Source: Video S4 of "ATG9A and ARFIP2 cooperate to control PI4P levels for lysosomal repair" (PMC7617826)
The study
The authors damage lysosomes in cultured cells with a chemical or with bacteria, and examine how the membrane protein ATG9A and its partners move between the Golgi and lysosomes. One part tests the adaptor complex AP-3, using fibroblasts from the mocha mouse, which lack AP-3 because AP3D1 is lost.

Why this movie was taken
The text cites it as live Airyscan confocal imaging of wild-type and mocha (mh/mh) mouse fibroblasts transiently expressing GFP-TGN46 (green, trans-Golgi network) and mCherry-3xFLAG-ATG9A, with no lysosomal damage mentioned. The label in the frames instead reads GFP-TGN46 (green) and Lysotracker (magenta, a dye for acidic compartments), so it is unsure whether magenta is ATG9A or LysoTracker. There are two side-by-side panels with no genotype labels; wild type left and mocha right is likely but not stated. Each panel has its own clock, starting at 00:00 and ending at 00:34 (left) and 00:44 (right), units not given. The scale bar length is not given.

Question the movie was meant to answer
How are the magenta-labelled structures distributed relative to the Golgi marker over time, and do the two panels differ?

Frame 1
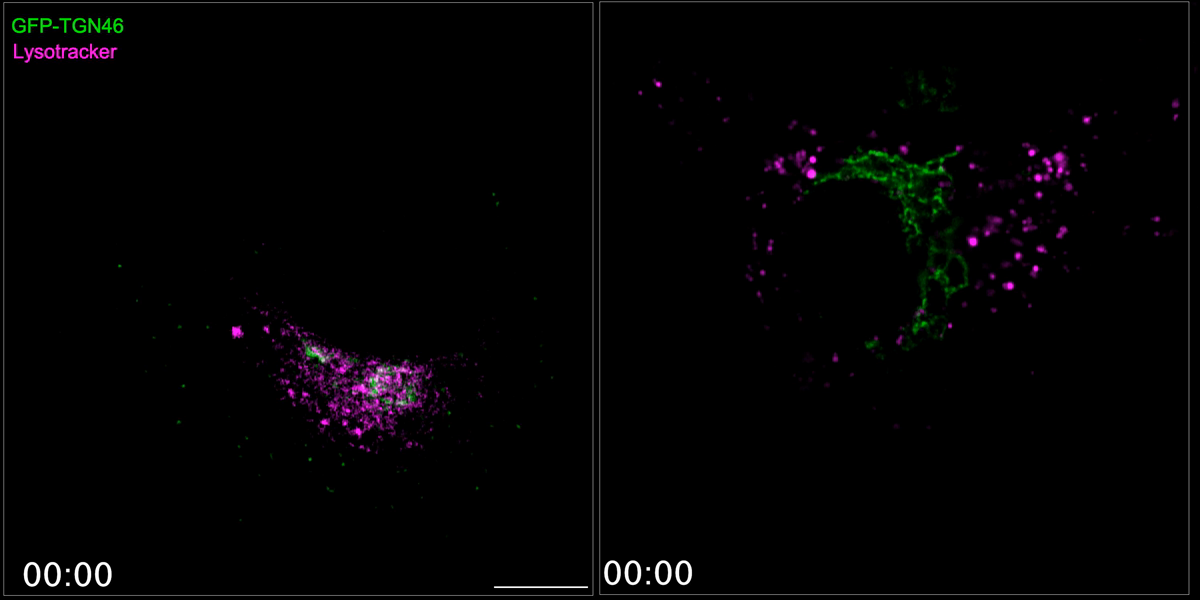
These fibroblasts sort membrane proteins at the trans-Golgi network (TGN), a tubular exit station beside the nucleus marked here by GFP-TGN46. From other work, ATG9A is a lipid scramblase that cycles in small vesicles between the TGN, endosomes and other membranes, with AP-4 helping to export it from the TGN (PMC6160451), while AP-3 sorts cargo from the TGN, endosomes or both toward lysosomes (PMC10235903). In worm neurons, where no AP-4 is known, ATG-9 leaves the Golgi through AP-3 (PMC9298430). Mocha cells lack AP-3, so the comparison asks whether AP-3 shapes where the second marker's carriers sit relative to the Golgi, apparently without lysosomal damage.

At the start, the two cells are organised differently. In the left cell, the TGN forms compact patches embedded in a dense juxtanuclear crowd of fine second-marker puncta; the marker overlaps the patches and is about twice as strong over them as in the surrounding crowd. In the right cell, the TGN is an extended tubular ribbon curving around the dark, unlabelled nucleus and almost free of the second marker, which fills discrete round vesicles, mostly outside the ribbon and out into the cell's arms. A few touch it: a bright pair at its tapered end and one at the tip of a thin TGN tubule.

The fine left-hand puncta would suit ATG9A vesicles, and the round right-hand ones would suit acidic endolysosomes, but either label remains possible. If left is wild type, the difference could reflect AP-3 loss; with one cell each, expression level, cell shape or focal plane could also explain it.

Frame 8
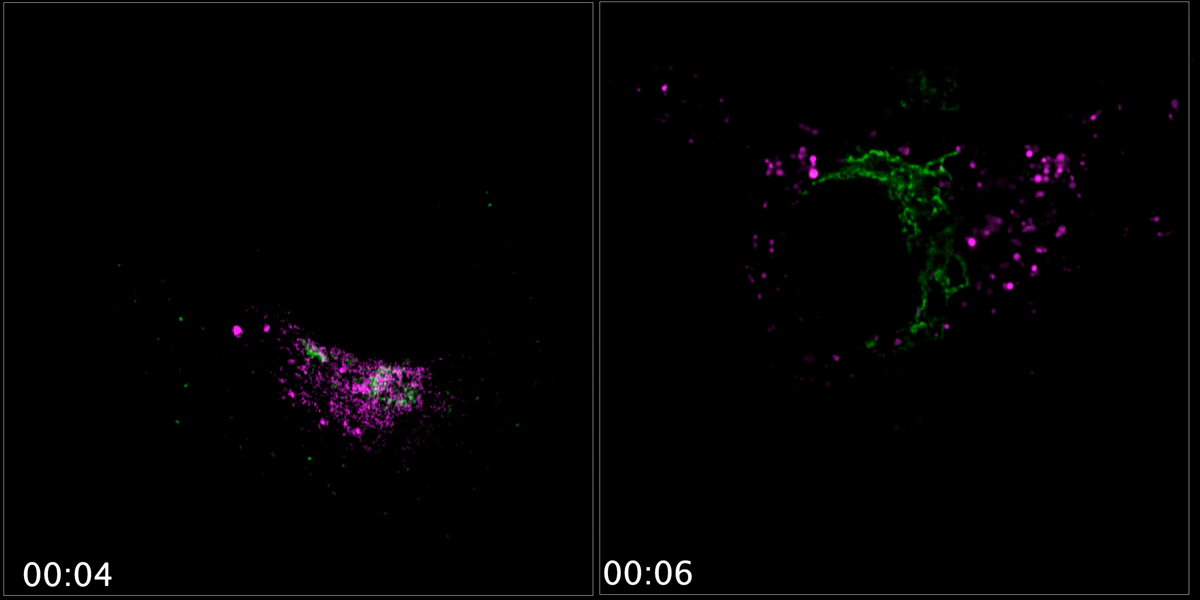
Both cells hold their overall layout while individual carriers jiggle locally. The TGN is steady on this timescale: the compact patches on the left and the curved ribbon on the right keep their overall shape, so any traffic is passing through a stable Golgi.

On the right, most second-marker vesicles stay near their starting points. A few shift by about their own diameter, including a bright one near the tip of the arm on the side of the ribbon's tapered end (the near arm), which moves slightly toward the cell body. The group beside that end of the ribbon also rearranges. Tethering with brief motor-driven steps along microtubules would explain this, though the movie shows no tracks. No vesicle visibly buds from or fuses with the ribbon.

On the left, the larger outlying bodies barely move. The fine puncta flicker from one frame to the next, much of it probably detector noise, but the texture beneath them largely persists, so the crowd is turning over slowly rather than streaming. The sparse peripheral TGN46 puncta are probably post-Golgi or endosomal carriers, since TGN46 is known to cycle via the plasma membrane (PMC10928510). The difference between the panels persists, so it is not a momentary arrangement.

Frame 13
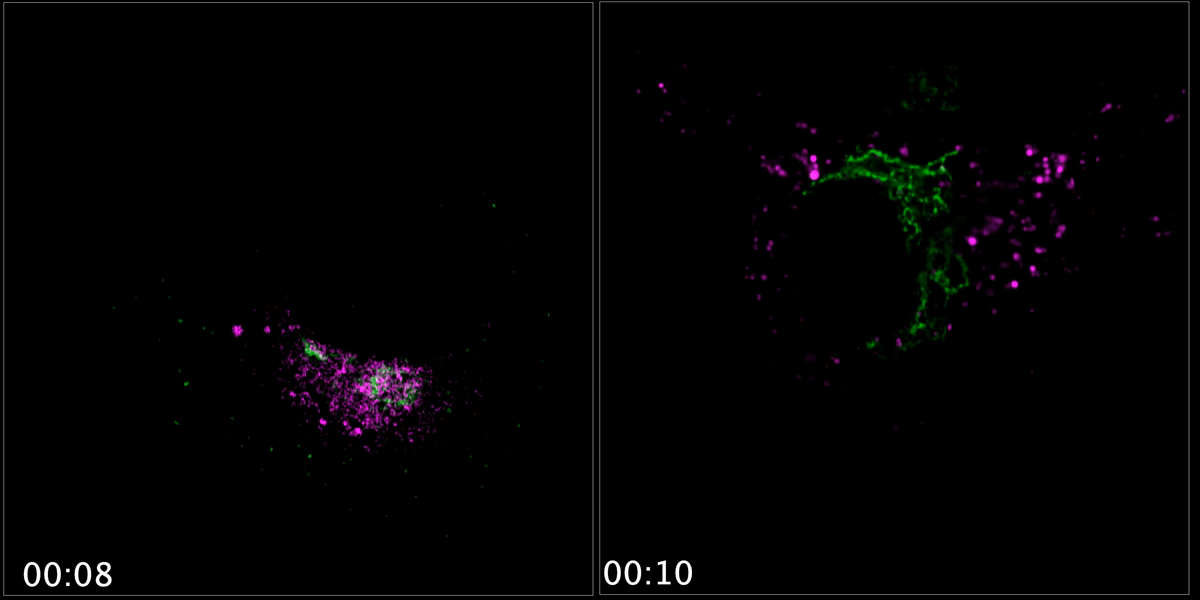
Movement in the right cell remains mostly local, but two vesicles now make directed runs outward, one in each arm. In the arm opposite the ribbon's tapered end (the far arm), a bright second-marker vesicle advances two to three of its own diameters away from the TGN over about four frames and then halts. In the near arm, a dimmer vesicle moves outward by about the same distance. Both runs probably reflect kinesin-driven transport along microtubules, although no tracks are labelled. The bright vesicle nearer that arm's tip, which earlier shifted toward the cell body, drifts slightly back outward, which suggests back-and-forth motion rather than sustained inward delivery. Most others, including the bright pair touching the ribbon's tapered end, hold position. That pair's persistence beside the TGN fits docking or simple proximity, and no transfer of marker is visible.

In the left cell, the TGN patches stay embedded among the fine puncta, with no net dispersal or gathering. The outlying large body stays put but dims slightly, probably from bleaching or focus rather than loss of cargo. The contrast between the cells therefore persists while individual carriers move.

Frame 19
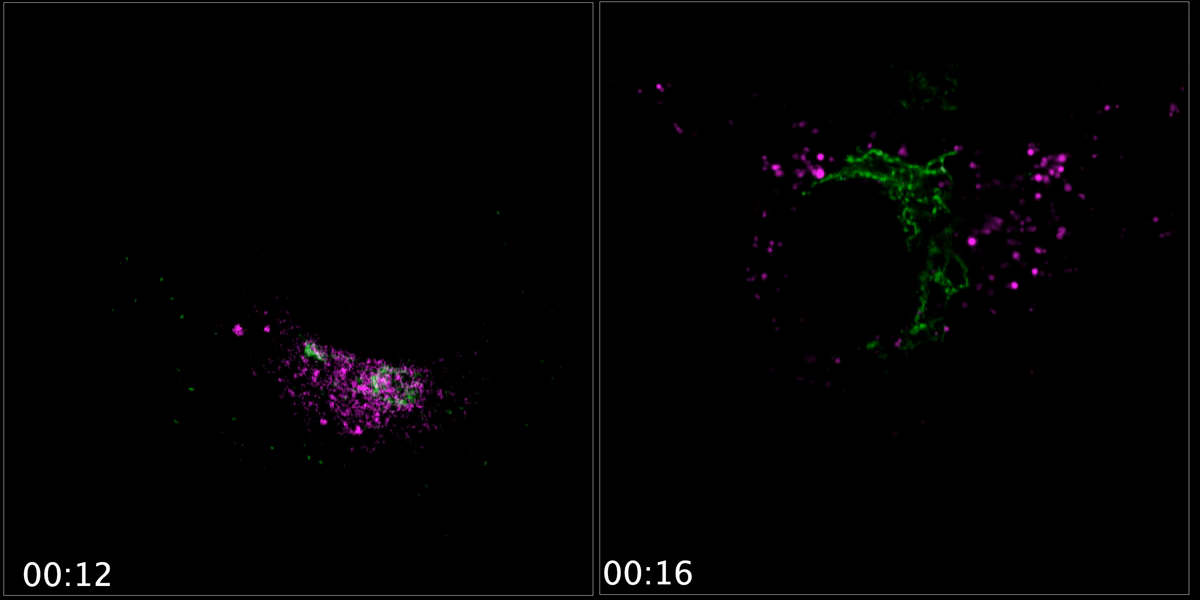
A second-marker vesicle separates from the bright pair at the tapered end of the TGN ribbon in the right cell and moves away from the Golgi toward the loose group beyond, covering about two diameters by the end of this interval. Meanwhile the pair itself creeps together toward and along the ribbon. Its spacing holds while the ribbon stays put, so this is local movement rather than drift of the whole cell. The two are probably tethered to each other or carried on the same stretch of cytoskeleton. Neither visibly fuses with the ribbon or loses its marker, so I still cannot tell contact from close passage.

In the near arm, the dimmer vesicle that ran outward keeps edging outward more slowly, whereas the one that ran along the far arm has stopped. That stop-and-go pattern fits short motor-driven steps between pauses.

In the left cell, the TGN patches and larger second-marker bodies stay in place. Sparse peripheral TGN46 puncta shift by small amounts in different directions, consistent with mobile carriers, although focus changes may contribute. The fine puncta flicker without a net change in their crowd, so the difference between the cells persists.

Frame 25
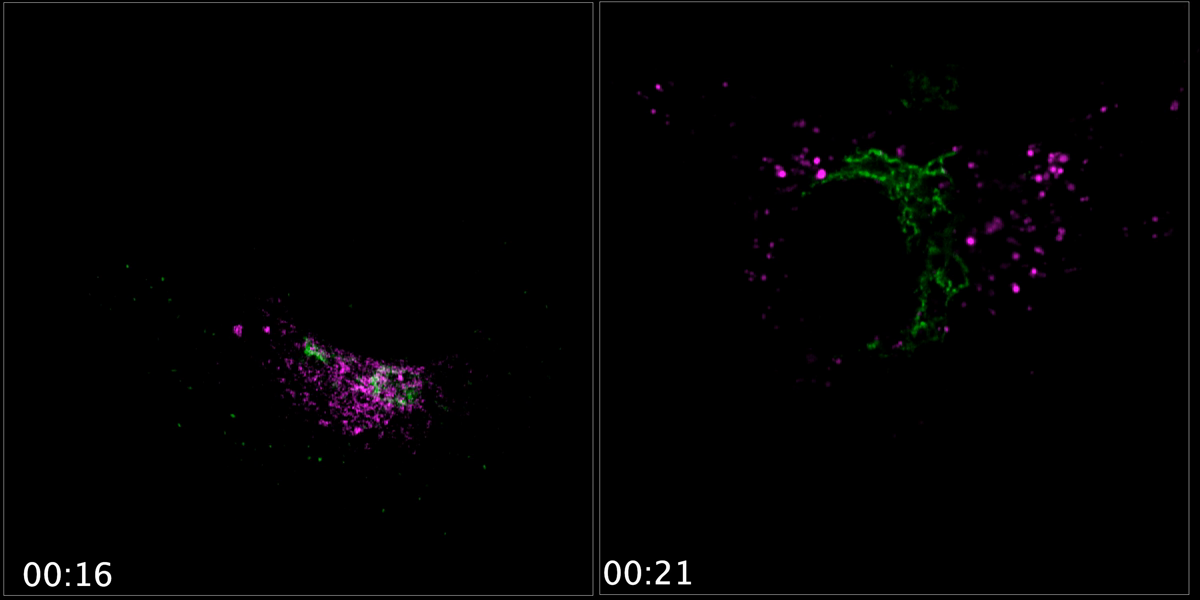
Two second-marker vesicles in the right cell run outward. The one that left the bright pair beside the TGN ribbon continues away from the Golgi until it lies against two smaller vesicles in the group beyond, so they show as one brighter spot. Because a single vesicle can be followed in, this is an arrival. Whether it merely rests against its neighbours, overlaps them in depth or begins endolysosomal fusion cannot yet be told. The pair has stopped creeping along the ribbon, and the ribbon neither moves nor gains the second marker.

In the near arm, the vesicle that had been edging outward holds roughly still, then jumps about three diameters in about one frame. It comes to rest still several diameters short of the bright vesicle near the tip. This fits a brief kinesin-driven step along a microtubule. Another vesicle brightens abruptly farther back along the same side, probably by entering focus, because no approach path is visible.

In the left cell, the TGN patches still overlap the fine puncta, while peripheral TGN46 puncta appear, vanish and shift. The crowd does not redistribute, so the contrast between the cells holds.

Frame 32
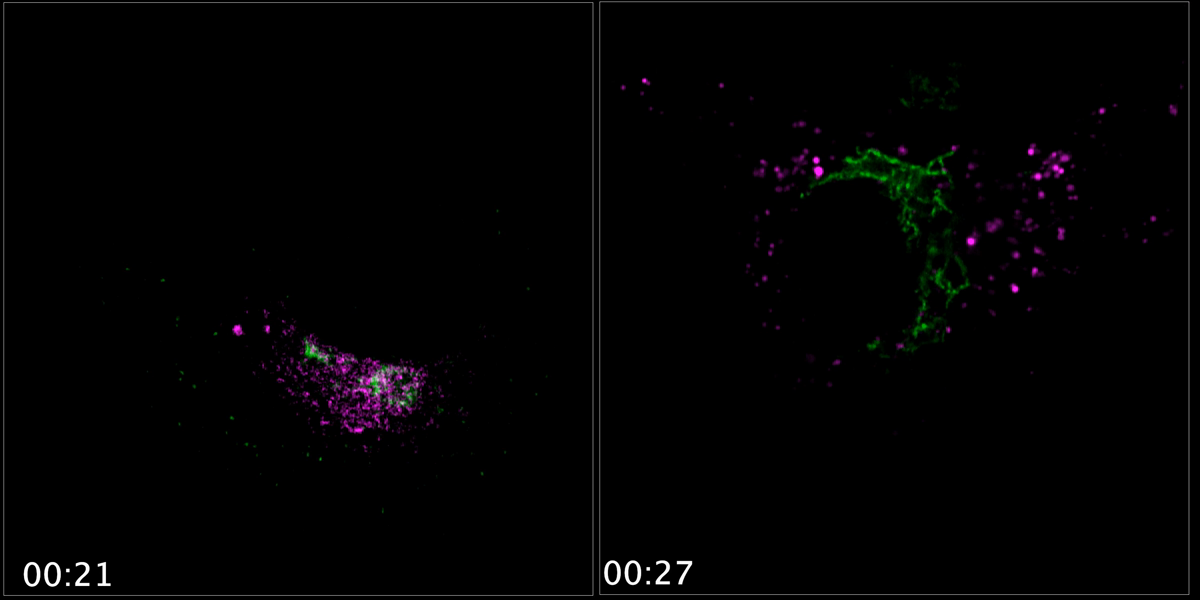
In the right cell, the bright spot beyond the ribbon's tapered end comes apart: the newly arrived second-marker vesicle shifts farther outward and fades from view, leaving the two smaller vesicles about where they were before it came. The bright spot was therefore probably a brief meeting or overlap in depth; endolysosomal fusion now looks unlikely, although brief contact with exchange of content remains possible. The pair touching the ribbon draws slightly closer together without visibly passing marker to it.

In the near arm, the vesicle that had jumped and paused makes a quick run of several diameters farther outward, and the bright vesicle near the tip then follows by a shorter distance. Their separate timing argues against drift of the whole arm and fits independent, probably kinesin-driven, steps along microtubules. Most other vesicles hold position.

In the left cell, the fine puncta still surround and overlap unchanged TGN patches. Their crowd has dimmed gradually, and the right cell's vesicles have dimmed too, so bleaching is the likely cause. The crowd does not spread outward, and the contrast between the cells persists.

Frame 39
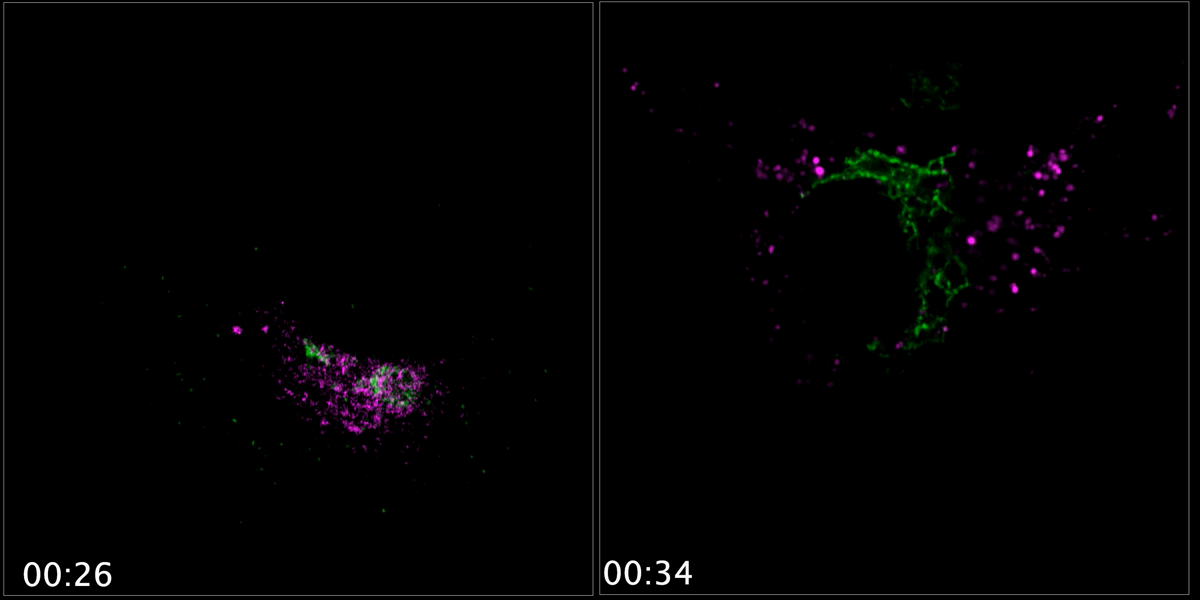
A dim second-marker vesicle in the right cell now moves about four of its own diameters toward the TGN. It ends partly overlapping a small TGN46-positive punctum lying just off the ribbon's tapered end. This is the clearest approach to TGN-marked membrane so far. It could be docking or chance passage at the same spot, and the overlap does not show fusion. The ribbon itself keeps its overall shape, and the bright pair touching it barely moves.

Vesicles in the arms keep shuttling in both directions. In the far arm, the vesicle that earlier ran outward and paused steps back toward the cell body by one to two diameters, then nearly stops. An individual carrier can therefore reverse, probably by switching from kinesin to dynein, although neither motor is labelled. Near the tip of the near arm, the trailing vesicle catches up with its neighbour and appears to pass it, ending farther out. The brighter of the two is afterwards the inner one, so their identities may instead have been exchanged where their paths met.

In the left cell, the fine puncta keep their crowd around the same TGN patches and the two outlying bodies hold position. Individual carriers move in both cells without reducing the difference in their overall distribution.

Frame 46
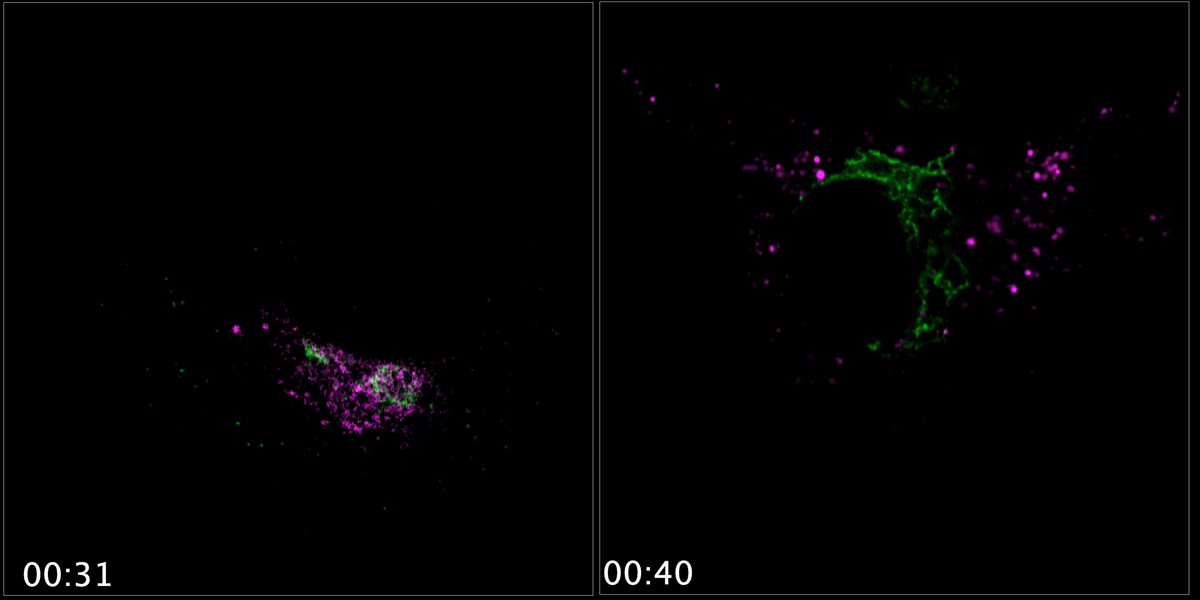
Carriers in the right cell's arms keep changing direction independently while the TGN stays put. In the near arm, the inner of the two second-marker vesicles near the tip moves several diameters toward the cell body, covering most of that distance early and then pausing. Its outer neighbour stays still, so the arm is not retracting. This is the clearest inward run in an arm so far, probably dynein-driven along a microtubule. The vesicle in the far arm edges outward again after its earlier backward step, so neither arm shows a steady net flow.

Beside the ribbon's tapered end, the dim vesicle that reached the small TGN46 punctum stays against it, so their contact is more than a passing overlap. The two signals remain offset, which fits docking or tethering better than merging. The loose group beyond stretches outward into a string of separate vesicles, and the bright pair touching the ribbon separates slightly without visible transfer of marker to the TGN.

In the left cell, several peripheral TGN46 puncta become visible, but no paths link them to the TGN, so they may be entering focus rather than newly exported. The fine puncta remain crowded around its patches, and the difference between the cells persists.

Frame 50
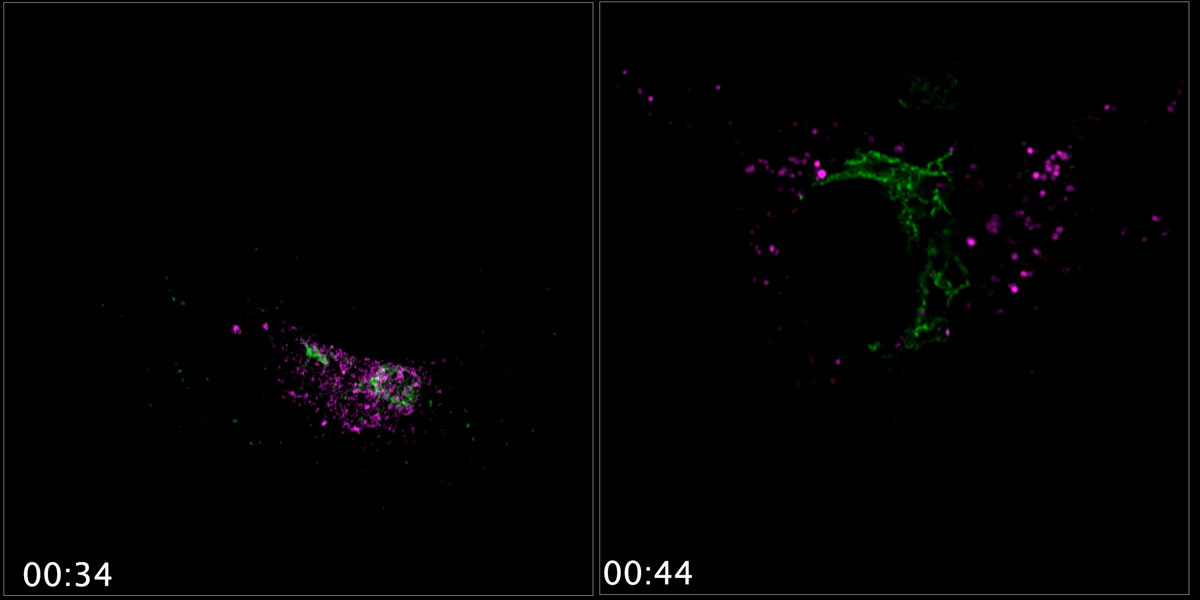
The two cells end the recording with their different arrangements intact, so individual carriers have moved without redistributing the second-marker population. In the right cell, the dim vesicle is still against the small TGN46 punctum off the ribbon's tapered end. The bright pair beside the ribbon draws together again after separating, while the ribbon holds its overall shape and gains no visible marker. Repeated approach and separation in the pair fits loosely tethered or crowded vesicles better than fusion. In the near arm, a dim vesicle farther out appears to step inward at the very end and meet another dim one, just outside the vesicle that ran inward and then paused.

In the left cell, a second-marker body at the crowd's outer edge, present in the same place since the start, brightens in the last two frames. It had dimmed and flickered before, so focus or noise is the likeliest cause, not a new carrier emerging. The fine puncta still surround and overlap the TGN patches, where the second marker remains stronger than in the rest of the crowd.

The cells differ consistently over this short period, but with unlabelled genotypes, an uncertain second marker and one cell each, the movie alone cannot attribute that difference to AP-3 loss.

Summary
Fibroblasts sort membrane proteins at the trans-Golgi network (TGN) and exchange them with endosomes and lysosomes through mobile carriers. In other work, AP-3 sorts cargo from the TGN, endosomes or both toward lysosomes (PMC10235903), and in worm neurons ATG-9 leaves the Golgi through AP-3 (PMC9298430). Here GFP-TGN46 marks the TGN, and the second marker is either ATG9A or LysoTracker; clock units are not given.

From 00:00, the left cell holds compact TGN patches within a juxtanuclear crowd of fine second-marker puncta. The right cell has a tubular TGN ribbon curving around the nucleus, with round second-marker vesicles mostly outside it. Both layouts last to the end (left 00:34, right 00:44).

Individual carriers do move. In the right cell's arms, vesicles run outward around 00:10, 00:21 and 00:27, and inward by 00:34 and 00:40, probably by motor-driven steps on microtubules. Beside the ribbon, one vesicle leaves a bright pair around 00:13, reaches a group farther out by 00:21, and is gone by 00:27, so their meeting was brief. Another, dim vesicle moves toward the TGN and lies against a small TGN46 punctum from about 00:34 to the end. In the left cell, the puncta flicker between frames, but their underlying pattern changes only slowly. No marker transfer into the TGN is visible.

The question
The movie answers this partly. In the left cell, second-marker puncta surround and overlap the TGN throughout, as at 00:00, 00:16 and 00:34, and the marker is about twice as strong over the TGN patches as in the rest of the crowd. In the right cell, the ribbon is almost free of the marker, as at 00:00, 00:21 and 00:44; a few vesicles touch it, including one that stays at a tubule tip. The clean ribbon argues that TGN46 signal leaking into the second channel does not explain the left-hand overlap. The panels therefore differ consistently, and neither distribution shifts toward the other.

The cause is not resolved. If left is wild type and right mocha, the difference could involve AP-3 loss. However, genotype and second marker are uncertain, there is one cell per panel, and expression, cell shape or focal plane could contribute. Overlap at this resolution does not prove shared membranes.

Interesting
1. A dim right-cell vesicle approaches a small TGN46 punctum off the ribbon's end and stays against it to 00:44. It may be docking with a TGN-derived or endosomal carrier. I am fairly sure of the contact, not of its meaning. Faster imaging in z-stacks with a tether or endosome marker would test this.

2. The left cell has scattered peripheral TGN46 puncta that change between frames (00:00, 00:16, 00:34), whereas the right cell shows few. TGN46 cycling through endosomes and the plasma membrane may differ between them. Confidence is low, because expression, display contrast and loss of faint signal on compression could explain it. Antibody uptake on TGN46's luminal domain, compared across many matched cells, would test this.

3. In the right cell, vesicles in the arms typically move farther than those near the nucleus, many of which stay put, including the bright one beside the ribbon on the side away from the nucleus; the run away from the ribbon around 00:13 to 00:21 is an exception. Central vesicles may be tethered or crowded. I am moderately sure of the pattern, not the cause. Tracking with labelled microtubules and ER, with and without nocodazole, would help.

4. Neighbouring right-cell vesicles keep very different brightness, with a dim, fuzzy group persisting among bright ones. They could differ in acidity, if the dye is LysoTracker, or in ATG9A content. Confidence is low, because depth also matters. Ratiometric pH imaging with LAMP1 in z-stacks would test this.

